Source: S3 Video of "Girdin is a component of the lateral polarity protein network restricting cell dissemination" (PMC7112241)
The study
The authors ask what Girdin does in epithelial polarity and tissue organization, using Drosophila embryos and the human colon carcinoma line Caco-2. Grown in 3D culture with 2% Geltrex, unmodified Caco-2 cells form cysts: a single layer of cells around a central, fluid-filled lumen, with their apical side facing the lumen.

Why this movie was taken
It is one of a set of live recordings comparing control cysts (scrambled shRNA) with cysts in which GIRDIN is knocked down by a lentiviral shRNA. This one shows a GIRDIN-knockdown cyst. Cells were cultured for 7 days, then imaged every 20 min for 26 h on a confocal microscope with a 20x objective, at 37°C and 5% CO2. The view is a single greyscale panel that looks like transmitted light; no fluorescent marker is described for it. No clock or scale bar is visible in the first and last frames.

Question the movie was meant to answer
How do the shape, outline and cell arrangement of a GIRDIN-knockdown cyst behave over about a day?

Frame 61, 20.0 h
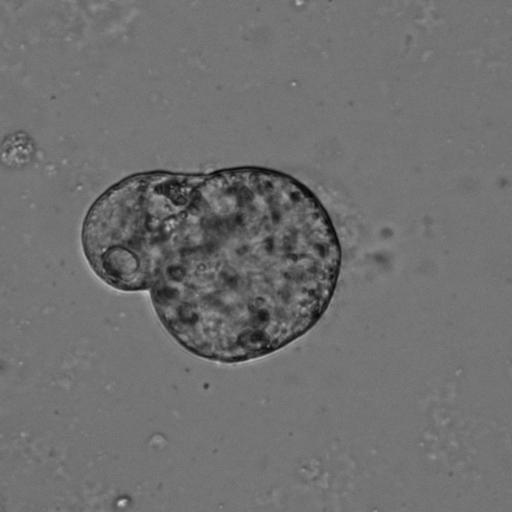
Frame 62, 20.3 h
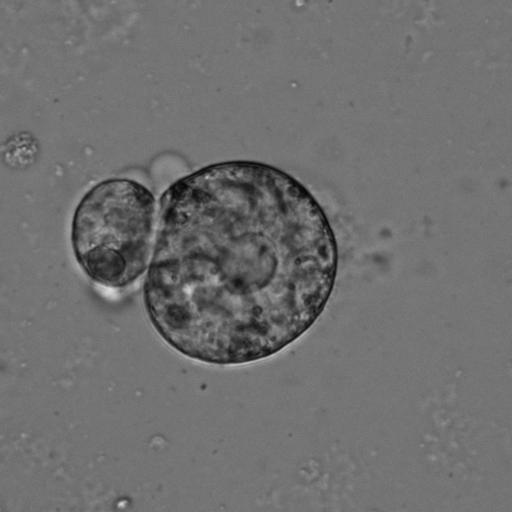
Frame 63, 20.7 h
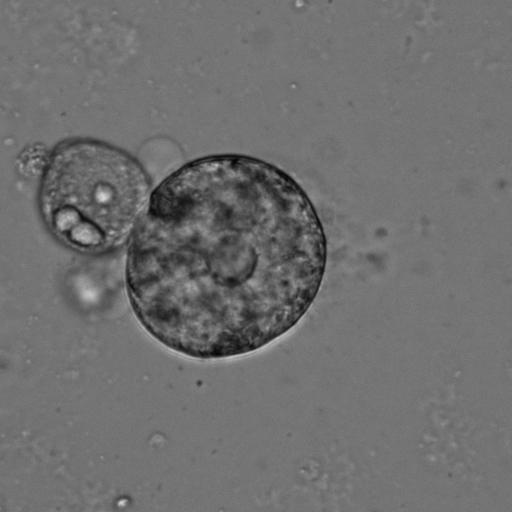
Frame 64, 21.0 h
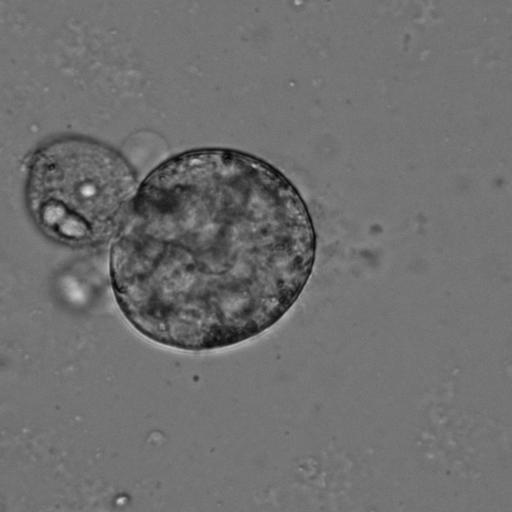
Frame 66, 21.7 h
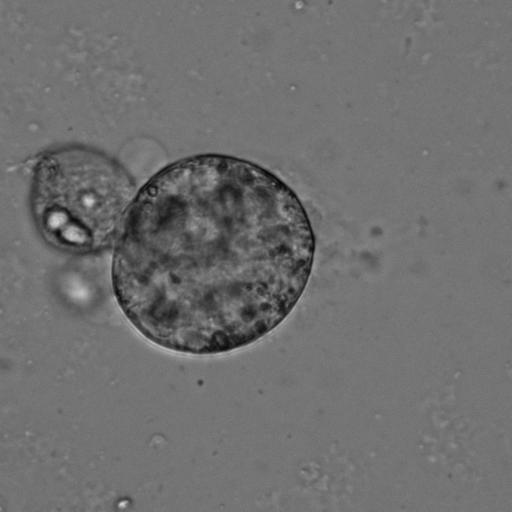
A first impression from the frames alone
The split is followed by a matrix jump toward the lobe side and a slow partial return. From 20.0 to 21.0 h the main mass shifts toward the lobe side. The particle below it and the debris beside the far wall shift the same way, while distant debris hardly moves. Over the following hours the mass and nearby particles creep partly back. If confirmed, nearby debris recorded a local force release followed by viscoelastic recovery. Simple recoil at a cut waist should drive the main mass away from the lobe, so the direction is unexpected. It may mean that a remaining lobe–matrix attachment pulls the pair.

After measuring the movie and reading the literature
Gel converges on a splitting cyst, then retreats
In the one clear cyst-splitting event filmed, the surrounding gel moved in toward the split from both sides within an hour (64 of 70 displaced patches, none away) and then moved partly back out over the next five hours; the cause was not tested.

First, what could not be tested: force. There is no myosin inhibition, marker, bead layer or rheology, and only one readable split.

What is seen: between 20.0 and 21.0 h a lobe comes away from a GIRDIN-depleted Caco-2 cyst. In those three frames 70 of 129 tracked background patches moved more than 1.5 px after stage correction; 64 pointed toward the lobe/neck and none away, on both sides of the cyst. Debris beside the far wall moved 10.4 px, debris farther out 5.7 and 3.6 px, and a far patch about 1 px. The main mass moved about 24 px the same way. Afterwards 81 of 88 displaced patches moved away and 2 toward. By 26 h near debris had returned by about a third, farther debris by more than half and the mass by about 40%. Time constants of 2-4 h depend on where the fit starts. One lower-left speck did not return in x.

So the first reader's jump and return are confirmed, but the jump is a convergence, not a release; only the later phase looks like release. This accounts for the 'unexpected' direction of the mass.

The cause is inferred. A contraction by cells still gripping the gel, at the lobe, neck or contact side, fits best. Axis-side matrix crept inward and the bottom outward beforehand, which suits a contractile dipole. Yet overall there was no net convergence before the split: 39 patches toward, 48 away. Surface-tension rounding that drags gel, or stored compression let go, remain possible.

Other movies give limited support. S2, another knockdown, has one inward episode followed by some outward motion as the cyst pinches and extensions first appear. The longer interval in a check shows little near-cyst return. Its extensions then last for hours without pulls, so extension alone is not enough. In S1, the control, two 1 px episodes match 2 of 3 bright-extension episodes; the shift test gives p 0.014, but the link with extension onset is absent. S4 is unreadable. Nothing here shows dependence on GIRDIN.

The paper shows the budding (Fig 5D) but no matrix motion in text, Fig 4, Fig 5 or S3 Fig. Force bursts as cells leave acini (PMC8070162) and intermittent pulling by cohorts (PMC4499882) are published. What is left is a single new case: gel converging on, then partly leaving, a splitting Caco-2 cyst.

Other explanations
1. Stage drift or registration error: excluded; opposite sides move oppositely and far specks stay within 1-2 px.
2. Elastic recoil of a cut waist: wrong direction for the main mass. Under 5%.
3. Release of an existing pull as cause of the jump: would send matrix outward; fits the later phase only. About 5%.
4. Loss of a push (compressed gel springing back as the cyst yields): also converges. Early frames 1-20 do show outward motion (35 away, 6 toward), so some stored compression is possible; weakened because axis-side matrix moved inward during frames 20-61. About 15%.
5. Passive drag or surface-tension rounding of the pair, pulling adhering gel: the mass moved about 2.3 times as far as adjacent debris. Does not alone explain the left debris. About 15%.
6. Focus or height change: the lobe does change focus at 62-63; cannot alone give opposed motions of in-focus specks. About 5%.

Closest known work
Nearest: PMC8070162 (opened, passages): MCF10A acini on elastic substrates show rising strain energy before basement membrane rupture and a second sharp rise at transmigration and dissemination. Same: a force burst as cells leave an acinus. Differs: elastomer, other cells, no lobe fission followed by gel return.
PMC4499882 (opened): beads pulled toward extending cohorts in collagen, which intermittently release their grip. Differs: no splitting.
PMC7854660 (opened): label-free collagen contraction toward spheroids.
PMC11069407 (opened): gel contracts toward spheroids by surface tension and poroelasticity; supports rival 5.
PMC6137025 (opened): live collective detachment, matrix-free, no force found in passages read.
PMC7192581, PMC4896628: abstracts only.
Left as new: the convergence-then-return of the gel timed to fission of a Caco-2 lobe; not found in 8 searches, and one event only.

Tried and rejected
Whole-field drift and main-mass shrinkage: rejected. First report's wider claim that inward pulls accompany cell extensions: narrowed after the sliding-window test; S2 extensions mostly bring no pull. Mask areas in a check include halo and are not used. Trackers of the particle below failed; corrected in a check. Sink exponents not interpreted. S4 dominated by moving cells and focus loss. The extension score in a check is a crude bright-pixel count and may miss or invent episodes; its S1 peak at frame 61 was not checked by eye.

